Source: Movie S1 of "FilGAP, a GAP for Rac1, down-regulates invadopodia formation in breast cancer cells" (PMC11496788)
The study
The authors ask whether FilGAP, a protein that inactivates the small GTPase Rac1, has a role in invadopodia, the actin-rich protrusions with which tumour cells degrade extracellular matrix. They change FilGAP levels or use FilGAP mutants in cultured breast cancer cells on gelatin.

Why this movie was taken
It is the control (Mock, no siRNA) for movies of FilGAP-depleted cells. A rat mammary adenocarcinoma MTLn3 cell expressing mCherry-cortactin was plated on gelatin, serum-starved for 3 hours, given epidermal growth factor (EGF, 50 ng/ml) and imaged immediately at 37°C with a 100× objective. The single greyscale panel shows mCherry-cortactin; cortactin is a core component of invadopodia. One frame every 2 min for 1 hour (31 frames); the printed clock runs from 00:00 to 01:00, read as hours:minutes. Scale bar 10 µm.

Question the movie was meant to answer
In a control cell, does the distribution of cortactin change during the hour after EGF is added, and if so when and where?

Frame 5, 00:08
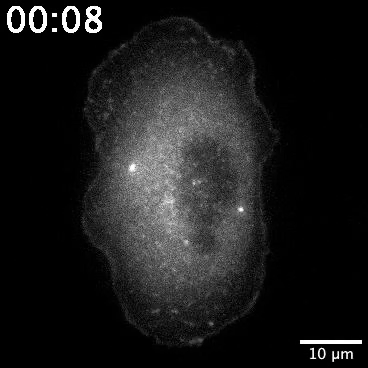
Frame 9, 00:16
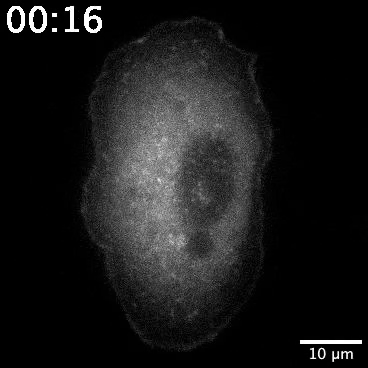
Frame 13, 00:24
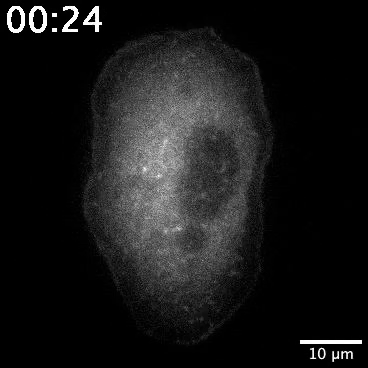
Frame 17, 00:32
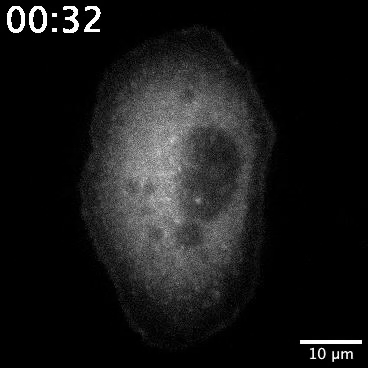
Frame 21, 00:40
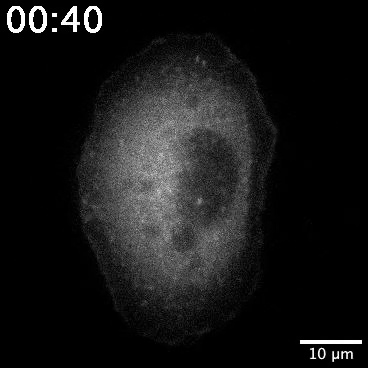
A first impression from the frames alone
The brief puncta beside the round compartment may belong to one recurring cortactin site that lasts more than 30 minutes. Seen: my notes treated these puncta as separate short events. Read in order, a punctum, patch or short row lies on the same side of the compartment in many frames: 00:06-00:10, 00:14-00:16, 00:20-00:30, more faintly at 00:32-00:34, and again at 00:42. The site shifts by eye about 3-4 µm from the compartment's flank into its notch with the nucleus. Established: cortactin works with Arp2/3 on endosomes as well as at invadopodia. Inference: a membrane domain may keep renewing branched actin. An endosome or macropinosome undergoing tubulation would do this, and so would a persistent perinuclear docking site. In that case the longest-lived cortactin organisation in this cell would be tied to a compartment and not to the matrix. Two-minute sampling cannot prove continuity.

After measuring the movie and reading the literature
One wandering cortactin spot beside the cell nucleus
In one cell, cortactin spots that look separate, beside a small dark round body near the nucleus, line up as one slowly drifting site followed for 16 minutes and perhaps 28 or more, but they do not stay at a fixed place on the body and are not shown to be attached to it.

The tests that would identify this site, a marker for endosomes, invadopodia or DNA, a z-series and faster sampling, cannot be run on these files. What follows concerns position and timing in one control cell.

After EGF, this MTLn3 cell shows many brief cortactin dots. The first reader proposed that dots beside a small, round, cortactin-poor body below the nucleus are one recurring site, tied to that body, and the longest-lived cortactin structure here. The first part largely holds. The other two are not supported.

What is seen. Spot linking found a track in 9 of 9 consecutive frames (10-18, 00:18-00:34) beside the body, climbing about 3.4 µm toward the notch with the nucleus. Shuffled frame order gave 95th percentiles of 6 or, with a wider mask, 8, so the margin depends on the mask. A longer path over frames 4-22 carries a spot in 14 of 19 frames, against a maximum of 5 for displaced and 8 for time-shuffled copies; it was chosen from the data, which flatters it. A kymograph around the body shows a diagonal. Five frames fail the threshold, and spots come in pairs at 00:10 and 00:14, so continuity from 00:06 to 00:42 is inferred.

What counts against attachment. The spot lies 0.6-2 µm outside the rim and slides about 2.3 µm relative to the body. Following the body does not improve recurrence (10 against 11 of 19 frames). In the KD#3 movie neither of two similar bodies has a track, although one has scattered spots nearby in 11 of 19 frames, a point in favour of some link. The GFP control has a changing nuclear-edge patch in 15 of 27 frames without a separate round body at its side, though a dark nuclear lobe lies some µm off. The longest continuous dot here lies in the nuclear footprint, 15 of 15 frames, 00:30-00:58, wandering up to about 1.9 µm.

Explanation, untested. A juxtanuclear cortactin site drifting independently of the dark body fits best, at about 55%. Endosomal actin and a perinuclear invadopodium precursor both remain open. Nearest known work places perinuclear cortactin invadopodia and CD63 vesicles side by side in fixed breast cancer cells; only the time course of one site is new.

The paper's Fig. 4 shows this cell to 10 min and plots dot counts; passages read do not describe recurrence or movement. Whether moving dots affected those counts was not tested.

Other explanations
(a) Actin domain on, or tubule from, the dark body's membrane, as first proposed: about 20%. For: one-sided preference, kymograph diagonal, one S3 body with spots in 11 of 19 frames. Against: usual gap near 1 µm, up to 1.95 µm; no fixed rim position; no gain in the compartment frame; no track at either S3 body. Untested: membrane or endosome marker.
(b) Ventral, matrix-bound invadopodium or cluster at one place: about 13%. For: the paper counts these spots as invadopodia; invadopodia are commonly perinuclear. Against: moves about 3.4 µm in 16 min and changes shape. This contrast is modest: the nuclear-footprint spot also wanders up to about 1.9 µm (198,200 to 187,205) before returning, and the two were not imaged with gelatin. Untested: TKS5, degradation, z.
(c) Unrelated vesicles in a busy perinuclear area: about 10%. For: gaps, spot pairs, second hot spot, a shuffled null of 8 with the wider mask. Against: ordered progression in 9 of 9 consecutive frames.
(d) Noise, drift or display artefact: under 2%; focus change may cause some gaps and was not separately measured.
The body itself may be a vacuole, macropinosome or nuclear lobe; its centre intensity (48-63) is close to the nucleus (51-74), so this is undecided.

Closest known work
Nearest opened: PMC6199335: in fixed MDA-MB-231 cells perinuclear cortactin/F-actin invadopodia and CD63 vesicles occupy the same area, near each other. Same: perinuclear cortactin dots close to endosomal organelles in breast cancer cells. Left as new: only the time course of one site in one MTLn3 cell and its drift past a cortactin-poor body.
PMC3098849 (opened): cortactin and Arp2/3 on early endosomes, needed for sorting and perinuclear movement, HeLa, with markers; no long-lived tracked site in the passages read.
PMC3380866 (opened): WASH/cortactin branched-actin domains on endosomes, WASH exchanging within about a minute; a possible renewal mechanism.
PMC4377574 (opened): over 80% of invadopodia in A375 melanoma lie under or next to the nucleus; an ordinary reason for the location.
PMC8047104 (abstract only): centrosome as a privileged site of WASH assembly and branched actin. Hong, Qi and Weaver 2015 and Kirkbride 2012 (cortactin at late endosomes) are cited in PMC6199335 and were not opened; a title search did not return the 2015 paper.

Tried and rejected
Anchoring to the compartment: no better in its frame of reference than in the laboratory frame (10 against 11 of 19). Longest-lived claim: contradicted by the nuclear-footprint spot. Extension to 00:42: a z 6.2-6.6 spot at frame 22 lies about 0.5-0.7 µm from the last tracked position, but after three sub-threshold frames; continuity unproven, and nothing follows it. Repeat at similar bodies in S3: no track at 2 bodies. Random-start forced tracking as a null was uninformative: real long-lived spots captured random starts (S4 95th percentile 27 of 27; main movie 95th percentile 9 of 19). First compartment centre was noisy and was replaced by a centroid tracker. The a check cell mask cut out part of the nucleus, splitting the nuclear-footprint track; a check corrected this.

